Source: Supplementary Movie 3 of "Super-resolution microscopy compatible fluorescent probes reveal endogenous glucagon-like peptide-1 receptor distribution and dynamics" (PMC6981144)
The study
The authors make fluorescent peptide labels (LUXendins) from Exendin4(9–39), a GLP1R antagonist, and test them as labels for the receptor in cells and tissues with several kinds of microscopy.

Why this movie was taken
It belongs to a single-molecule test of two far-red probes; this one uses LUXendin651, which carries the dye silicon rhodamine (SiR). Live CHO-K1 cells stably expressing human SNAP-tagged GLP1R were labelled with 100 pM probe for 20 min, a low dose chosen so that only some receptors are labelled, then washed. They were imaged at 37 °C by TIRF microscopy (637 nm laser, ×100 objective), which lights only a thin layer near the coverslip. Single grey channel, one panel: bright signal is probe fluorescence. 95 nm per pixel, so the 256-pixel field is about 24 µm wide. Listed as 20 frames per second (the methods give a 60 ms exposure); 400 frames. No printed clock or scale bar.

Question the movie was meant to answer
Can individual labelled receptors be distinguished in live cells, and how do they behave over the recording?

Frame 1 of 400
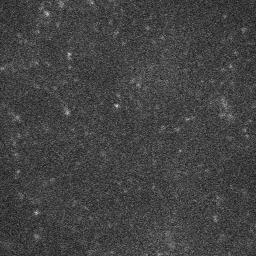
GLP1R is a class B G-protein-coupled receptor. When GLP-1 engages its extracellular domain and transmembrane core, it couples mainly to Gs and raises cAMP, and in other work agonists also drive it into endosomes. LUXendin651 is built on Exendin4(9–39), which lacks the N-terminal residues needed for activation, so it should occupy the receptor without switching it on and leave most labelled receptors at the surface; radiolabelled Exendin(9–39) was not internalised in an insulinoma line, while the agonist was (PMC5245897). The SNAP tag plays no part in the signal; SiR on the bound peptide reports the receptor. TIRF restricts the view to the adherent plasma membrane and the cytoplasm just above it, and the recording, about 20 s at the listed rate, tests whether receptors diffuse, pause or stay confined there.

At the start, a small labelled fraction of receptors is scattered across the membrane as roughly 70 to 80 spots above the noise, about 20 of them bright, and many near the size of a diffraction-limited point, as expected from 100 pM probe. The brightest stand alone, while others lie close together, including a loose group toward one side of the field. Brighter or elongated spots could be neighbouring receptors, oligomers, receptors moving during the exposure, or label in vesicles near the membrane. One frame cannot separate these, prove single molecules or reveal mobility; the weakest spots barely exceed noise.

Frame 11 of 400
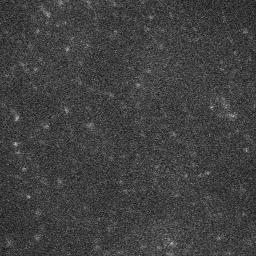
Labelled GLP1R already shows mixed mobility within about half a second. One receptor spot, followed through successive frames, drifts roughly 0.5 µm in short steps. That is plausible for a membrane protein diffusing in the bilayer, and typical of GPCRs tracked in other work, though one path cannot give a diffusion coefficient. Nearby, another spot moves little more than its own blur, and several others, including the loose group, hold their places. These receptors are probably slowed by cortical actin, clathrin-coated pits or contacts with other proteins, or they may sit in vesicles docked near the membrane; nothing here distinguishes these.

Other signals are short-lived. A bright isolated spot in the middle of the field is lost from its site within two frames, while a new one emerges near the slow spot, brightens briefly and dims. Fast movement, SiR blinking or bleaching, or probe dissociation could each contribute, so these changes do not demonstrate internalisation.

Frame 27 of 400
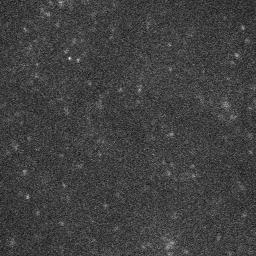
Labelled GLP1R continues to show two behaviours over this interval of roughly 0.8 s. One receptor spot stays within about 0.2 µm of its starting place throughout. A freely diffusing GPCR, at coefficients typical of other work (around 0.1 µm²/s), would usually wander about 0.5 µm, so this favours tethering or confinement, although one track is not decisive. A second spot shifts by no more than about 0.4 µm, brightening and dimming on the way; a neighbour briefly overlapping it, or a vesicle changing height in the evanescent field, could explain this. The loose group also persists.

Other labels are seen only briefly. One spot holds its place for about 0.25 s and then is lost, while another is clear in only one of the sampled frames. Two compact spots, about 0.8 µm apart and easily resolved, have just appeared where neither was evident about 0.15 s earlier. Rapid diffusion or SiR switching on is plausible. Spots remain plentiful, so there is no sign yet of wholesale bleaching or receptor loss.

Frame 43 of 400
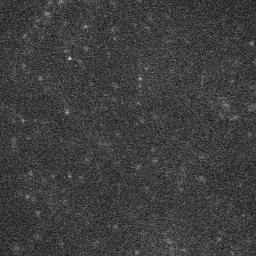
Labelled GLP1R, or at least its dye, now shows that losing a spot need not mean losing a receptor. The brighter of the two recently appeared spots fades, is undetectable for roughly 0.2–0.4 s, then returns to the same place within a pixel or so and is still there. This strengthens the earlier suggestion of SiR switching over rapid diffusion for that spot: a stationary molecule blinking explains it most simply. A second receptor could have arrived at the same trapping site, and such a sharp, immobile spot might even be probe stuck to the glass. Its partner does not return clearly.

Other receptors keep their places for about 0.8 s. One spot, barely visible at first, brightens and then stays within about 0.2 µm, briefly elongating, perhaps as a neighbour overlaps it; two more are equally stable, and the loose group persists. Such confinement is unlikely for free diffusion, though its cause is unresolved. Fainter, blurred spots change between frames too much to track, as mobile receptors might.

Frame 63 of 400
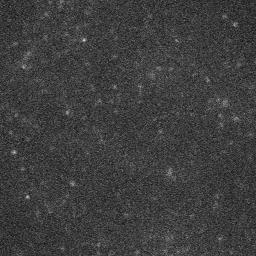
Labelled GLP1R still divides into held and mobile receptors, and the on-off behaviour of the dye is now clear. The brightest stationary spot of the previous frame switches off within one frame, stays dark for about 0.3 s, relights at the same site to the same peak brightness, goes dark again between frames, and flashes once more at about half strength before ending undetectable. Abrupt, repeated switching to one level at one place fits a single SiR dye blinking at a fixed site better than successive receptors arriving there, though stuck probe remains possible.

About 2.3 µm from that site, another spot emerges early in the interval, is clear by its middle and stays fixed for the remaining half second. Two older spots also keep their places, one intermittently elongated as if holding two labels or a small moving neighbour. Such confinement fits anchored receptors, but does not identify the anchor. Another spot may have shifted about 0.7 µm before slowing, which could be diffusion into a temporary trap, although a gap makes its identity uncertain. The loose group persists while its fainter members change. Spots remain plentiful but are about 15% fewer than at the start, the first sign of dye loss outpacing replacement.

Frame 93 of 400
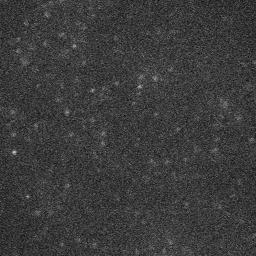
Labelled GLP1R remains at fixed sites for the full 1.5 s, lengthening the evidence for confinement. Several spots stay within about 0.1–0.2 µm of their starting places, though their brightness varies. One in the middle of the field is faint at first and becomes clear by the end without leaving its site; another, briefly elongated, returns to a compact form. Free diffusion at coefficients typical of other GPCRs would usually carry a receptor several times farther, but anchored receptors, docked vesicles and stuck probe all remain possible.

Other receptors wander. One appears to travel about 1.1 µm in 0.65 s and then to come most of the way back by the end, a reversal that suits random diffusion, though another label could have crossed its path. Some apparent jumps are not movement: in two pairs of spots about 1.2 µm apart, the members brighten at different times but are visible together in between, so each pair is two separate labels. The brighter member of one pair switches off between frames and flashes once more at its site 0.25 s later, as a blinking dye would. The loose group's outer members fade while its core persists. Spots are still numerous, but about a fifth of the opening number has gone.

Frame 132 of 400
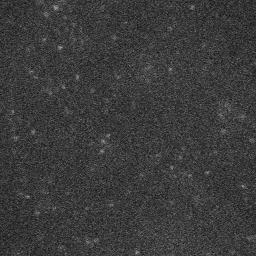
Labelled GLP1R keeps its split between held and moving receptors, now clearest in two neighbours. One mid-field receptor travels about 1.5 µm in the first 0.75 s, then lingers within a few tenths of a micrometre until it is lost about 0.75 s later. Some 1.5–2 µm from its path, another stays within about 0.1 µm and then disappears in a single step about 0.55 s into the interval. The first diffuses as GPCRs do in other work (around 0.1 µm²/s); the second was anchored, or was stuck probe, and its abrupt end fits bleaching or blinking of one dye. A third spot, near the edge of the field, shifts about 0.6 µm inward over the last 0.65 s. In contrast, several spots keep their sites for most or all of the 2 s.

Some other bright spots flash for one or a few frames, which suits SiR blinking but leaves their fate unknown. Nearer the cell's middle, three neighbours shift and overlap before separating by 0.7–1 µm, perhaps moving within a small domain. Two other groups fade to haze, plausibly through bleaching or probe loss; that does not show that the receptors left. Overall numbers keep falling, to about 70% of the opening count.

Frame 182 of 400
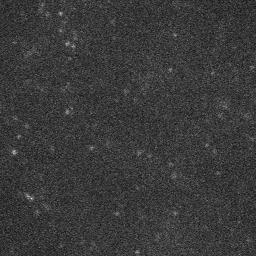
Labelled GLP1R again shows slow wandering beside long confinement. One receptor spot moves about 1.3 µm over roughly 2 s, nearly pausing before a larger final step, then fades. If it is one molecule, it diffuses about as expected for a GPCR. Another keeps its site for over a second, then shifts about 0.6 µm, which looks like release from a temporary trap; if so, that spot is neither permanently anchored nor stuck to the glass.

Several others stay within about 0.1 µm for 2 s or more, too still for free diffusion. At two such sites a second label comes close. At one, it is first resolved about 0.7–0.9 µm away, then nearer, until the two form a single elongated spot. This is probably a mobile receptor meeting a held one, but at this resolution proximity does not show dimerisation. The blinking spot seen between about 1 and 3 s flashes twice more at exactly its old site, so that dye survived dark spells of a second or more. The three mid-field neighbours blur into haze. New spots keep appearing but do not balance the losses: the number has fallen by about 40% since the start, with the remaining spots as bright as before, so dyes are being lost one by one rather than dimming together.

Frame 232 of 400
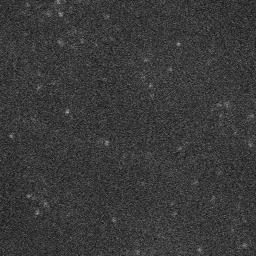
Labelled GLP1R shows that close encounters at a held site can end and repeat. The elongated spot formed last time resolves after about 0.7 s into a fixed spot and a partner about 0.6–0.8 µm away; the two merge again about 0.75 s later, separate once more after nearly half a second, and then the partner fades. If it is one partner throughout, it stayed in the neighbourhood for some 2 s, perhaps within a shared confining patch, without forming a stable dimer. Another receptor keeps its site for the whole 2.5 s while a fainter label appears beside it twice, about 0.7–0.8 µm away each time; one passing receptor or two could explain this.

Trapping also looks reversible. One spot stays within about 0.4 µm for some 1.2 s, then shifts about 1 µm, with a gap that leaves its identity slightly uncertain. Mid-field, a blurred new spot shifts by only a few tenths of a micrometre, then sharpens, as if slowing. The brightest spot near one edge stays in place, then is lost in a single step without a visible path, so bleaching, blinking or probe release is more likely than slow lateral escape. Such losses outrun appearances: fewer than half the opening number of spots remain.

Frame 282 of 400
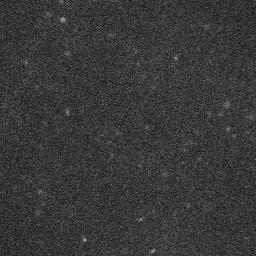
Labelled GLP1R moves between free and held states in both directions. One receptor spot drifts about 1.1 µm in the first 0.85 s, then lingers within roughly 0.4 µm for the remaining 1.6 s, as if entering a confining patch. Near the opposite corner, another does the reverse, hovering for about 0.85 s, then travelling some 1.5 µm in 0.8 s before it is lost. A third, at a site held since the start, goes dark between one frame and the next after 2.25 s. A weaker spot then lies about 1.2 µm away, but it is already visible beside the held one in the last lit frame and no path joins them. This is therefore probably loss or blinking of the held label's dye, with a second label nearby, rather than release from a trap.

Its neighbour and another spot stay within about 0.1 µm throughout, still consistent with anchoring or stuck probe. A broader, hazier signal also stays put, perhaps several receptors in one membrane domain or vesicle. The bright mid-field spot and its companion fade to haze, while a new spot appears elsewhere and stays put, so distinct receptors can still be followed, though only about 40% of the opening number remain.

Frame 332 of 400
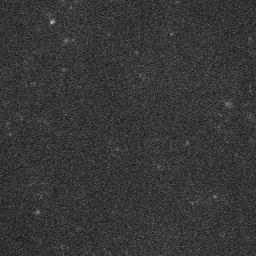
Labelled GLP1R still covers the full range from wandering to complete hold. One receptor spot pauses for about 0.4 s, then travels some 2.3 µm by the end, mostly one way. It is faint partway, so a handover between molecules is possible; if it is one receptor, random diffusion suffices without a motor. Another hovers within about half a micrometre for 1.6 s, then moves about 1.2 µm in 0.85 s, as if freed from a confining patch.

A third holds its site within about 0.1 µm for over 2 s, drops to half brightness or less for about 0.6 s and recovers, then falls abruptly to about a third and stays there as a faint remnant. No departing spot is seen. Steps between partial levels at one site mean that it probably holds more than one dye, and so perhaps more than one receptor, with one label blinking or bleaching while another stays lit. The hazy signal and a compact spot stay put throughout. Two new spots about 2.2–2.5 µm apart stay near their sites for 1.6 s. Several lower spots are lost and the middle looks sparser, in line with a field-wide fall to about a third of the opening number, so bleaching or probe loss is outpacing new arrivals.

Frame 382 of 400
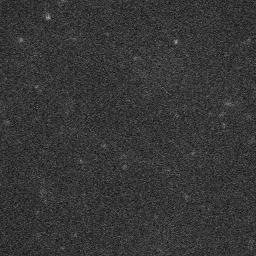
Labelled GLP1R again switches between wandering and hold, and one receptor shows capture clearly. It drifts about 0.8 µm in the first 1.25 s, shifts roughly another 0.9 µm within 0.4 s, then stays within about 0.15 µm for the last 0.85 s. If it is one molecule, it has probably diffused into a tether or confining patch; its brightening could reflect less motion blur. The brightest receptor does the opposite, hovering within about 0.3 µm for 1.25 s, then moving roughly 1 µm and partly back. That reversal suits diffusion better than directed transport.

Another spot holds its site within about 0.1 µm for 2.1 s, then vanishes within 0.4 s with no visible path, favouring bleaching, blinking or probe loss over lateral escape. The hazy signal and a fixed spot persist but dim. Several faint labels now occupy the middle, one apparently wandering about 1 µm, but this is a local, partial return: the middle holds about a third of the spots it had at the start, and the whole field just over a quarter, so the progressive loss continues.

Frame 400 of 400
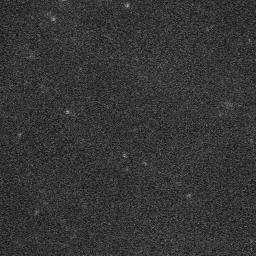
Labelled GLP1R ends the recording still split between wandering and held receptors. In 0.9 s, one receptor drifts about 1.8 µm, mostly in the first 0.45 s, then slows and blurs into haze. If it is one molecule, random diffusion with partial confinement would suffice. The bright receptor near it moves only within about 0.6 µm, neither free nor firmly anchored.

Several labels appear partway through and then stay within about 0.1 µm for the remaining 0.45–0.75 s. One relights the long-held site that had shown only a faint remnant for almost 3 s, returning to its former brightness; another reaches full brightness in a single frame. Without visible approach paths, SiR switching on at held receptors is more likely than capture of arriving ones, and stuck probe is not excluded. The receptor captured in the previous interval vanishes between two frames at full brightness, again favouring dye loss or blinking. The hazy signal persists.

After about 20 s, spots remain separable and many can be followed briefly, but only about a quarter of the opening number are left. Mobility is varied, with some apparent switching. Abrupt on and off steps suit single dyes at some sites, while others hold more than one label; what holds them in place is not shown.

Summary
GLP1R is a G-protein-coupled receptor that diffuses in the plasma membrane. LUXendin651 binds it through an antagonist peptide, so its SiR dye should mark receptors without activating them; TIRF shows those on the adherent membrane. At the start, roughly 70 to 80 sparse spots marked the labelled receptors, and from the first seconds some wandered while others stayed put: one apparent path, begun in the first frame, covers about 2 µm in 3.4 s, and later ones are similar. From about 1.3 to 3 s, and again in flashes up to about 8.5 s, one spot switched on and off at the same site, best explained by SiR blinking. Apparent switching between wandering and hold is clearest from about 14 to 19 s. Throughout, the number of spots falls steadily, by about two thirds every 13 to 14 s, to a quarter at the end, while the remaining spots stay as bright as before. Labels are thus lost one by one, often in a single step, without a departing path. Bleaching, long dark states or probe loss explains this without internalisation, which is never seen directly. In the paper's companion recording, the other far-red probe on the same kind of cell loses over 90% of its spots in 5 s, which also suggests that loss depends largely on the dye. Times assume 20 frames per second; the 60 ms exposure implies a slightly longer recording.

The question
The movie answers this largely. Individual labelled spots are clearly distinguishable in live cells, in frame 1 and still in frame 400. Blinking to one repeated level (frames 43 and 63) and single-step losses (frames 132, 232, 282, 382 and 400) suit single dyes, but one site steps between partial levels (frames 332 and 400), so some spots hold more than one label. Behaviour is mixed. Simple linking of spots into 174 tracks of at least 20 detected positions (about 1 s) gives a median diffusion coefficient near 0.05 µm²/s, within the range of other GPCRs (0.088 for the class B parathyroid hormone receptor, PMC11615292), while about 30% fall below 0.01, effectively immobile. Some seem to switch (frames 282, 382). Gaps and identity swaps in the crowded early frames make these values rough.

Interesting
First, two fixed sites carry signal at both ends of the recording. One stays lit throughout and dims slowly without blinking, unlike a single dye; the other steps between about three levels and returns to full brightness at about 19 s. They could be lasting receptor traps such as clathrin structures, or clumps of probe stuck to the glass. I am confident that each holds several labels but not of the cause. Test with labelled clathrin, and with receptor-negative cells or excess unlabelled antagonist.

Second, receptors seem to be captured and released, and one mobile label merges with a held one more than once within about 2 s (around 9 to 11 s). If the fixed spots are receptors, confinement does not need agonist activation. Confidence is moderate for switching and low for mechanism; one apparent release, near 14 s, was a dye going dark beside a second label. Track receptors labelled through the SNAP tag, with no ligand, antagonist or agonist, and disrupt cortical actin.

Third, a loose group of spots on one side gives way to a hazy patch, about 1 µm or more across, that rises and falls in brightness but persists to the end. It could be a receptor-rich domain, a membrane fold or vesicles near the coverslip. I am confident it persists, but its identity is a guess. Test with a general membrane dye, an endosome marker and variable-angle TIRF.

